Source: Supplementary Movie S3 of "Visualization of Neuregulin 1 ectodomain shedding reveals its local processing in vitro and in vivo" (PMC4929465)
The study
The authors built N-CISSOR, zebrafish NRG1 with mCherry on its extracellular part and GFP on its intracellular part, to follow release of the NRG1 ectodomain (shedding) in cultured cells and zebrafish embryos.

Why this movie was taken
It compares the normal sensor (WT) with a mutant (MUT) lacking 14 amino acids around the known cleavage sites. Serum-starved HEK293T cells transiently expressing either sensor are filmed by fluorescence microscopy (60x objective) and given PMA, an activator of protein kinase C; the label "+PMA" marks treatment. Colour is the mCherry/GFP ratio, from red (high) to blue (low); brightness is GFP intensity. Losing the mCherry part while keeping GFP would lower the ratio. Two panels side by side, without genotype labels; from the paper's figure order, left is probably WT and right MUT, but this is not certain. Frames are about 1 min apart; the clock, apparently h:min, runs from 00:00 to 01:11. No scale bar is visible in the frames seen.

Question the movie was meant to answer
Does the mCherry/GFP ratio change after PMA, where in the cell, and does this depend on the NRG1 cleavage sites?

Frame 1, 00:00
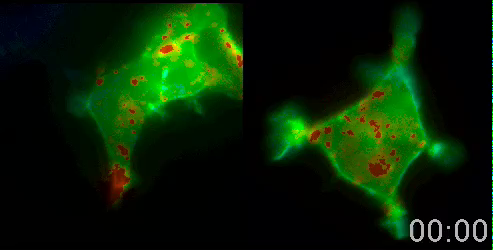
N-CISSOR sits across the membrane of these HEK293T cells, with mCherry on the NRG1 ectodomain outside (or inside the lumen of vesicles) and GFP on the cytosolic tail. After passing through the ER and Golgi, NRG1 reaches the plasma membrane, where metalloproteases such as ADAM17 are known to cut its stalk. The mCherry part then diffuses away while the GFP stub stays, so the local ratio falls. PMA mimics diacylglycerol and activates PKC, which promotes this shedding in other work; serum starvation should keep it low beforehand.

No PMA label is showing yet, so this is probably baseline. Both the probable WT cells, which touch one another, and the single probable mutant cell with its corner processes carry sensor throughout, at an intermediate ratio. Discrete high-ratio bodies lie inside both, probably endolysosomes, where mCherry outlasts acid-quenched, degraded GFP; they need not report shedding. The plasma membrane already has a lower ratio than the interior, most clearly along the mutant's edge and processes. Because the probable mutant shows this too, basal cleavage at the deleted sites cannot be its only cause; cleavage elsewhere or the interior's mCherry-rich compartments could contribute. The informative comparison is therefore each cell's membrane ratio against its own starting value.

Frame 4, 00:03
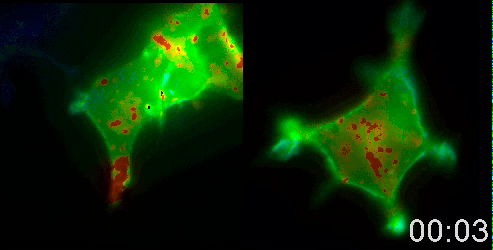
Both cells are still in what is probably their resting state: no PMA label has appeared, and neither shows a sustained fall in ratio along its outer membrane. The probable WT cells' contact keeps its low-ratio strip, and the mutant's edge stays lower than its interior, so these differences predate any labelled stimulus. Black specks near the WT contact are probably saturated pixels, where the ratio cannot be read.

What does change is membrane traffic. The high-ratio bodies shift and reshape from minute to minute in both cells; the large one in the upper WT cell elongates, while the mutant's corner body is gone and its large central body becomes narrower. Such mobility fits endolysosomes, probably carried along microtubules, although focus changes could also alter their outlines. The mutant's corner processes and the WT cells' fine protrusions remodel too, probably through actin turnover. Local ratio flicker from this traffic sets the background that a PMA response must exceed.

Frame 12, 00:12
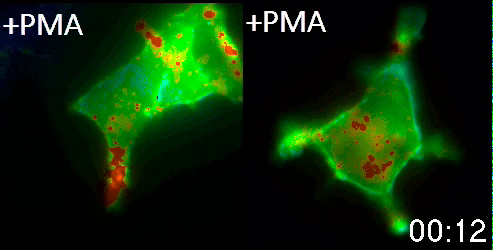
PMA now reaches both cells: the label is absent at 00:10 and present at 00:12, so PKC has had about two minutes at most to act. The lower-left probable WT cell's ratio was already drifting down: low-ratio patches appear in its body by about 00:06 and persist, although the drift amounts to less than half a step of the ratio scale. The neighbouring WT cell's body keeps its ratio; only its free edge gains a thin low-ratio rim from about 00:07. PMA cannot explain this onset if the label marks its addition. Basal shedding could, as could movement of high-ratio vesicles out of that region or a focus shift. A PMA response must therefore exceed a small, local drift.

The probable mutant's outline keeps its low-ratio edge without a comparable new change, while its left process ends at a higher ratio, against a uniform loss of mCherry. In both cells, probable endolysosomes keep moving: the WT upper cell's bodies shift toward its margin, and the mutant's scattered ones gather into fewer clusters, also beginning before the label.

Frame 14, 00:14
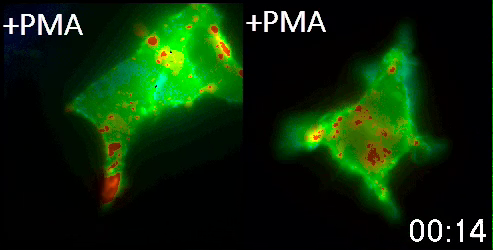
PMA's first visible effect is probably on cell shape rather than on the sensor ratio. Between 00:13 and 00:14 the probable mutant's left process gains a broad, faint apron and its lower process a tapering tip, while the upper one also changes form; its outline now changes by about 10% of the cell's area per minute, against about 4% before the label. PKC activation can drive actin-based ruffling and spreading in other cells. In the paper's companion movie, PMA-treated cells with and without the metalloprotease inhibitor GM6001 also remodel faster at the label, while the vehicle-treated cell hardly does, so this response probably does not need shedding.

High-ratio bodies, probably endolysosomes, enter the mutant's processes, and a bright one concentrates at the base of the left apron. In the WT lower process, the merged high-ratio mass splits into separate pieces.

Neither cell yet shows a new, sustained membrane ratio fall. The WT low-ratio patch beside the cell contact fades at 00:13 and returns, so it is flicker, and the lower-left cell's patch adds little to its pre-label drift. The mutant's lower edge loses its sharp low-ratio rim, but it also blurs, so a focus change could explain that. The apron's low ratio is equally uncertain, because it is thin and dim.

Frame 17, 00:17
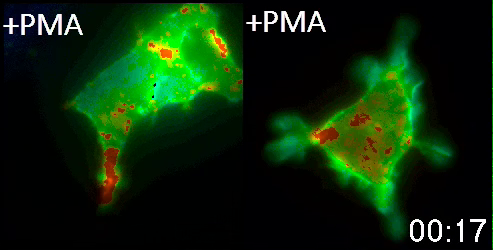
The probable mutant is now spreading vigorously, which makes the PMA effect on shape suspected at 00:14 more likely. Within about three minutes thin lamellae or lobes extend from every corner, and its lower and right edges ruffle. The left apron rounds into a lobe by 00:16, then divides. PKC-driven actin remodelling would fit. The probable WT cells barely change outline, perhaps because they are held by their neighbours, so this need not be a genotype effect.

The mutant's new lobes have a low ratio, but they are thin and dim and probably contain mostly plasma membrane with few mCherry-rich vesicles, so cleavage is not required. Its interior ratio instead rises as high-ratio bodies, probably endolysosomes, gather at the left corner.

In WT, the low-ratio zone covers more of the lower-left cell, and beside the contact it widens at 00:16 and holds at 00:17. PMA-stimulated shedding could contribute, but this extends the earlier decline. High-ratio bodies re-cluster in the WT lower process, so the fall is regional rather than uniform.

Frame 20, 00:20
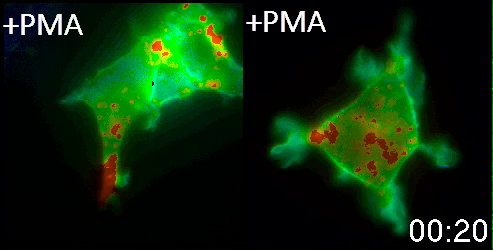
The probable WT cells now remodel their edges too, so the stronger outline response I noted in the mutant at 00:17 was partly a difference in timing. From 00:18 the lower-left WT cell draws its outer corner into a spike, a protrusion grows below the cell contact, and by 00:19–00:20 a small lobe buds from the lower process. PKC-driven actin remodelling in both cells would fit.

The lower-left cell's early low-ratio patch partly reverses at 00:18–00:19, back to about its level at the label, so the pre-label drift was not the start of a steady decline. The neighbour's body beside the contact instead goes on losing ratio, and the new protrusions, contact and nearby free edge have a low ratio. Shedding of the mCherry ectodomain at the plasma membrane could produce this. However, the probable mutant's right and lower-left edges also become thinner and lower in ratio by 00:19–00:20, so cleavage at the deleted sites cannot be the whole explanation; thinner edges or focus could contribute.

The mutant keeps its corner lobes while most of its lower-edge ruffles recede. Its probable endolysosomes gather centrally at 00:19, then spread out, and the left-corner cluster splits, so its interior stays mCherry-rich.

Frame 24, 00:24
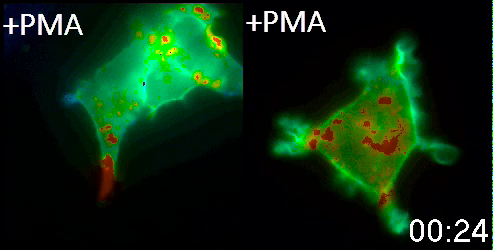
The probable WT cells now lose mCherry relative to GFP across most of their bodies, the clearest divergence from the mutant so far. The fall takes hold from 00:21–00:22, about ten minutes after PMA appeared, and by 00:24 the low-ratio zone covers most of both cell bodies. In the lower-left cell it runs several times faster than the pre-label drift, which had stalled in between, and it includes the neighbour, which had not drifted, so PKC-stimulated shedding is more likely than a continuation of that drift. Widefield imaging includes membrane above and below the cytoplasm, so cutting over the whole surface could produce this. Probable endolysosomes stay high, fitting a protected lumenal pool. The lower process tip does too, but GFP in its high-ratio part has dimmed by about a third since 00:16, so its ratio is weaker evidence. Focus or bleaching could still contribute.

The probable mutant's interior shows no such fall, as expected if the deleted sites are needed, but this is one cell. Its high-ratio bodies merge centrally into a crescent by 00:23, and others enter the lower process.

WT protrusions mostly retract, the outer spike shrinking to a very low-ratio knob by 00:22. The mutant's right lobe rounds, shrinks, then re-extends within minutes, resembling ruffling or blebbing rather than steady spreading.

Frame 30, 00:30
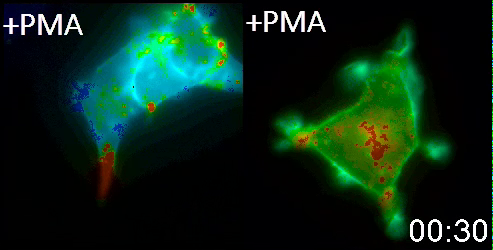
The probable WT cells keep losing mCherry relative to GFP, and the fall steepens about 14–18 minutes after PMA appeared. It deepens at the lower-left cell's outer body from 00:26, but by 00:27 the neighbour's body is as low, so the two cells respond almost together rather than by a front crossing their contact. Total GFP stays within about 2% from 00:24 to 00:30, so mCherry is falling rather than GFP rising, as expected if PKC-stimulated proteases release the ectodomain and leave the GFP stub. In HEK293 cells PMA is known to bring mature ADAM17 to the surface within five minutes (PMC5059621). By 00:30 the dim outer corner and upper flanks of the lower process reach the scale's bottom, where background errors matter most.

Many WT endolysosome-like bodies near the contact also fall in ratio, perhaps through dispersal or overlying low-ratio membrane. One at the free edge persists from 00:26, and the lower process tip stays high.

The probable mutant's peripheral interior now declines modestly as its high-ratio bodies gather centrally. This qualifies the 00:24 contrast: the deletion may limit the loss, but redistribution, residual cleavage or bleaching could lower the mutant ratio too. Its upper-left and right lobes become rounder and blurred, probably ruffles lifting or folding out of focus.

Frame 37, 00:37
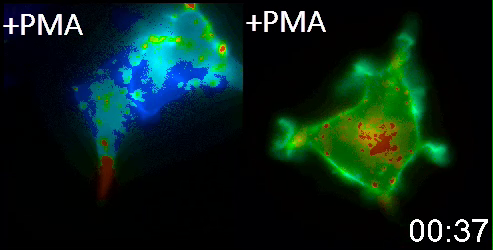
The probable WT cells are losing mCherry relative to GFP further. The lowest-ratio zone opens near the neighbour's free edge at 00:31, joins across the contact between 00:33 and 00:35, and covers much of both bodies by 00:37. The ratio scale is stepped, so this front may be a gradual decline crossing a threshold. GFP remains bright along the neighbour's free edge, so background error, my concern at 00:30, cannot easily explain the fall there; continued ectodomain shedding with retention of the GFP stub fits. A lobe swelling where the contact meets the free edge also has very low ratio. The high-ratio body there splits by 00:33 and disappears, while the lower-left cell's centre, probably richer in internal sensor, lags.

The probable mutant shows no comparable fall, supporting dependence on the deleted sites. Its endolysosome-like bodies consolidate centrally and leave the left corner, where the ratio drops, so redistribution suffices for that loss. Its lower lobe withdraws by 00:36.

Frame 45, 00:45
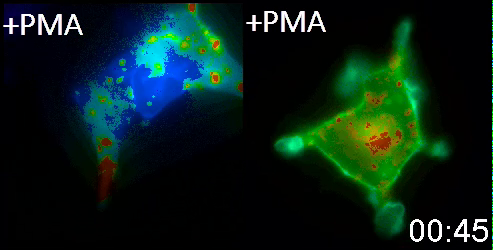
Ectodomain loss in the probable WT cells is now consolidating locally rather than spreading. Beside the contact, the low-ratio patches fuse by about 00:42 into a GFP-bright zone that fills the enlarged lobe, consistent with retained GFP stubs. A high-ratio body crosses this lobe at 00:40–00:41, then leaves it, so traffic alone can change its local ratio. The neighbour's far side meanwhile recovers to an intermediate ratio as high-ratio bodies, probably endolysosomes, collect there; this fits redistribution of the internal pool or cell movement, and weakens my 00:37 picture of a steadily advancing fall. The lower-left cell's centre and high-ratio process change little.

The probable mutant's interior still holds its ratio, as expected without the cleavage sites. Its high-ratio bodies regroup near the left corner by 00:42, then disperse by 00:45. The left ruffle condenses into a knob, while a lower protrusion becomes a balloon-like lobe on a narrow neck between 00:42 and 00:44. Its speed and rounded, outlined form suggest blebbing, although actin-driven protrusion remains possible.

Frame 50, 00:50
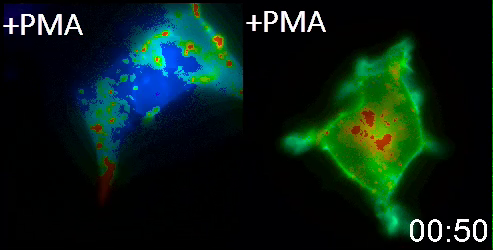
The probable WT cells have reached something like a plateau: since 00:45 the low-ratio zone around the contact has held its extent and GFP brightness. Ectodomain cutting may be slowing, or balanced by delivery of intact sensor, although the stepped scale could hide a continuing loss. A body of higher ratio appears at the enlarged lobe's margin by 00:47 and stays there, while the lobe's tip flattens. More such bodies mark the lower-left cell's centre, and its high-ratio process narrows, so mCherry-rich compartments, probably endolysosomes, still circulate through a cell whose surface is depleted.

The probable mutant's interior again keeps its ratio, and its rim shows no further fall. Its high-ratio bodies leave the periphery and regroup into a few large central clusters from 00:48, perhaps by inward transport and clustering or fusion.

The mutant's balloon-like lower lobe crumples by 00:46 into an irregular, folded protrusion. Blebs can retract this quickly, but the folds look more like ruffling, as do those spreading along its upper edge as the upper process shortens.

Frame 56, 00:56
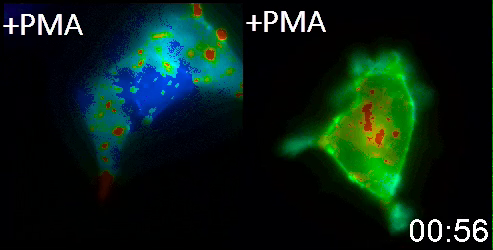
Net ectodomain loss in the probable WT cells has not resumed, extending the plateau. The low-ratio zone beside the contact remains GFP-bright but loses about a fifth of its area: the lower-left cell's inner flank returns to an intermediate ratio by 00:55–00:56, and the zone's extension into the neighbour breaks up at 00:56. The lower-left cell's GFP has meanwhile dimmed by about 9% since 00:50, so loss of GFP stubs could raise its ratio; delivery of intact sensor, cell movement or small changes across a scale step could too. The neighbour's high-ratio bodies become fewer, larger and rounder by 00:56, perhaps through endolysosome clustering or fusion.

The probable mutant keeps its interior ratio, still consistent with impaired cleavage, while its central high-ratio clusters fragment and regroup. It loses its right corner process by 00:52, leaving a smooth edge, and its pointed upper process gives way to ruffles. A low-ratio, GFP-bright patch settles inside its lower corner from about 00:52; membrane folding there or residual cleavage could explain it, so the mutant is not wholly unchanging.

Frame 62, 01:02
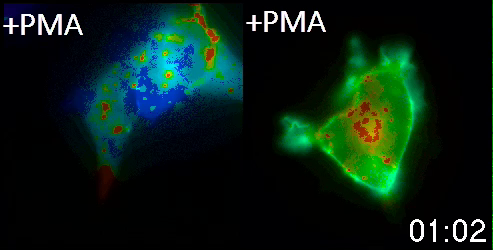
The lower-left probable WT cell now regains some mCherry/GFP ratio, so the slight retreat I noted at 00:56 has become a modest, mostly one-sided reversal; the neighbour's average ratio barely changes. The low-ratio zone beside the contact begins breaking up by about 00:59 and is patchier and smaller by 01:02. The lower-left cell's GFP falls another 10% meanwhile, while the neighbour and the probable mutant keep theirs, so general bleaching is an unlikely cause. Loss of GFP stubs would fit (γ-secretase cuts NRG1 within the membrane in other work, PMC4073283), as would thinning or withdrawal of that cell, which can let other light bias a dim ratio. Delivery of intact sensor remains possible. In the neighbour, high-ratio bodies, probably endolysosomes, elongate and line up into a near-continuous chain by 01:02.

The probable mutant withdraws its lower lobe between 00:57 and 01:00. Its low-ratio patch then contracts to the corner instead of spreading inward, favouring folded or gathered membrane over progressive cleavage. The left process narrows at 00:58, then reopens as a creased ruffle, so actin remodelling remains active. Its high-ratio bodies cluster centrally, forming a broken ring by 01:02, perhaps around the centrosome or Golgi region, while the surrounding interior keeps its ratio.

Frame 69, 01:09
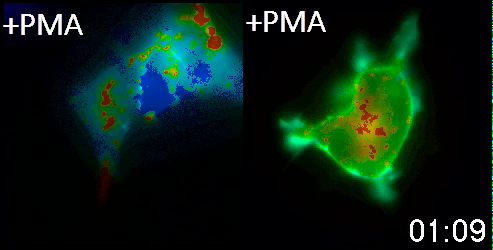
The probable WT cells now differ clearly: the lower-left cell recovers ratio while the neighbour does not. Its outer corner regains an intermediate ratio by 01:09, but its GFP has also fallen by about 13% since 01:02, with none lost in the neighbour. Loss of GFP stubs, or thinning of this cell in a dim region, could therefore raise the ratio without new intact sensor, although delivery is not excluded. Beside the contact, the low-ratio patches consolidate from about 01:05 into a compact zone; it fits a residual pool of GFP stubs, but GFP there dims too, by about a sixth. High-ratio bodies, probably endolysosomes, line up into a column in the lower-left cell and an arc above the contact, while the neighbour's chain rounds up at its end, suggesting clustering or fusion.

The probable mutant's interior still shows no sustained ratio fall. Its lower-corner low-ratio patch vanishes by 01:07 as that corner rounds and extrudes a new lobe, further favouring gathered membrane over cleavage. A long upper process extends from 01:04. Its central endolysosome ring breaks, partly re-forms at 01:07 and scatters again, so it was not a stable arrangement.

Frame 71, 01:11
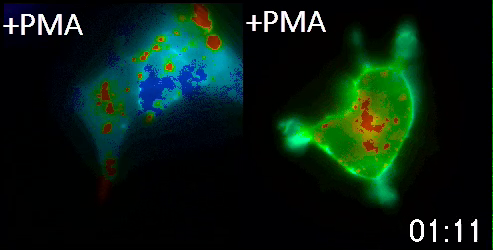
The lower-left probable WT cell ends the movie with its ratio partly restored, while the neighbour stays low and the local pattern is still in flux. The compact low-ratio zone beside the contact opens a hole at 01:10 and is fragmented by 01:11; arriving intact sensor, loss of GFP stubs, movement or a scale step could explain this. The lower-left cell's process also returns to an intermediate ratio as a high-ratio body, probably an endolysosome, appears above its tip, but its GFP is now so dim that this ratio means little. The arc above the contact resolves into rounder, separate bodies.

The probable mutant keeps its interior ratio while its central endolysosome-like bodies join into a bent cluster. Its long upper process swells into a knob, so protrusions are still remodelling about an hour after PMA.

Overall, the large ratio fall in WT alone supports shedding that needs the deleted sites. PMA is its probable trigger: the pre-label drift was small, local and partly reversed, and both WT cells fell together about ten minutes after the label. In the paper's companion movie a PMA-treated cell falls in ratio, but vehicle- and GM6001-plus-PMA-treated cells do not, which fits metalloprotease cutting. Few cells are shown in each case.

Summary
N-CISSOR reports NRG1 cleavage because a membrane protease can release the mCherry ectodomain while the GFP stub stays, lowering mCherry/GFP. At 00:00 the probable WT and mutant cells had similar intermediate ratios, with high-ratio bodies (probably endolysosomes) inside. A small, local drift (under half a step of the ratio scale) began in the lower-left WT cell at about 00:06, before the PMA label at 00:12, stalled, and partly reversed at 00:18–00:19. The main fall took hold in both WT cells from 00:21–00:22, covered most of their bodies by 00:24, steepened from 00:26 to 00:30, and deepened around their contact by 00:37. Total GFP changed by only about 1–2% between 00:24 and 00:37, as expected for retained stubs. The ratio levelled off around 00:45–00:50. It then rose by about one step in the lower-left cell, whose GFP fell by about a third, but not overall in the neighbour. Vesicle-like bodies often stayed high, fitting a protected lumenal pool; the lower process did too, but became too dim to rely on. The probable mutant's interior drifted down by less than half a step over the whole movie, against roughly two and a half steps in the lower-left WT body by 00:45. Its protrusions remodelled faster from 00:13, and WT edges followed from 00:18.

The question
The movie largely answers this for the cells shown. The ratio falls after PMA in the probable WT cells: compare 00:00 and 00:17 with 00:30 and 00:56. The fall crosses the cell bodies, consistent with shedding over the whole surface seen in widefield, and is deepest near the contact, while vesicle-like bodies stay high. The probable mutant shows no comparable fall, which supports dependence on the deleted sites. PMA is the probable trigger, since both WT cells fell together about ten minutes after the label and much faster than the earlier drift. This movie has no vehicle control, but the paper's companion Movie S1 does: the PMA-treated cell falls in ratio, whereas the vehicle-treated and GM6001-plus-PMA cells do not. That argues against simple bleaching and fits metalloprotease cutting. Panel identity is still inferred, there are few cells, and the stepped scale and focus limit local readings.

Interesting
First, the probable mutant ruffled and extended lobes soon after PMA (00:13–00:17), its outline changing more than twice as fast as before. PKC may remodel actin independently of NRG1 cleavage. I am fairly confident, because in Movie S1 PMA also speeds outline changes with GM6001 present, and vehicle hardly does. PKC-inhibitor controls with LifeAct imaging would test the cause.

Second, high-ratio bodies persisted in the depleted WT cells and became rounder and larger by 00:56. Endolysosomes may cluster or fuse while holding mCherry that outlasts GFP. I am fairly confident the bodies persist, but their identity is a guess. LAMP1 labelling, and bafilomycin to remove acid quenching, would test it.

Third, the WT fall stopped by about 00:45, and the lower-left cell later regained ratio as its GFP dimmed. Cutting may slow as surface ADAM17 declines: in HEK293 cells PMA raises it within five minutes, then it falls slowly over 90 minutes (PMC5059621). γ-Secretase might remove GFP stubs, which would raise the ratio without new sensor, but thinning of the cell could look similar. My confidence is low: the PMA-treated cell in Movie S1 keeps falling to 01:11, its vehicle-treated cell drifts slowly upward, and the lowest scale step could hide further loss. Separate mCherry and GFP traces, brefeldin A to block delivery, and a γ-secretase inhibitor would distinguish these.

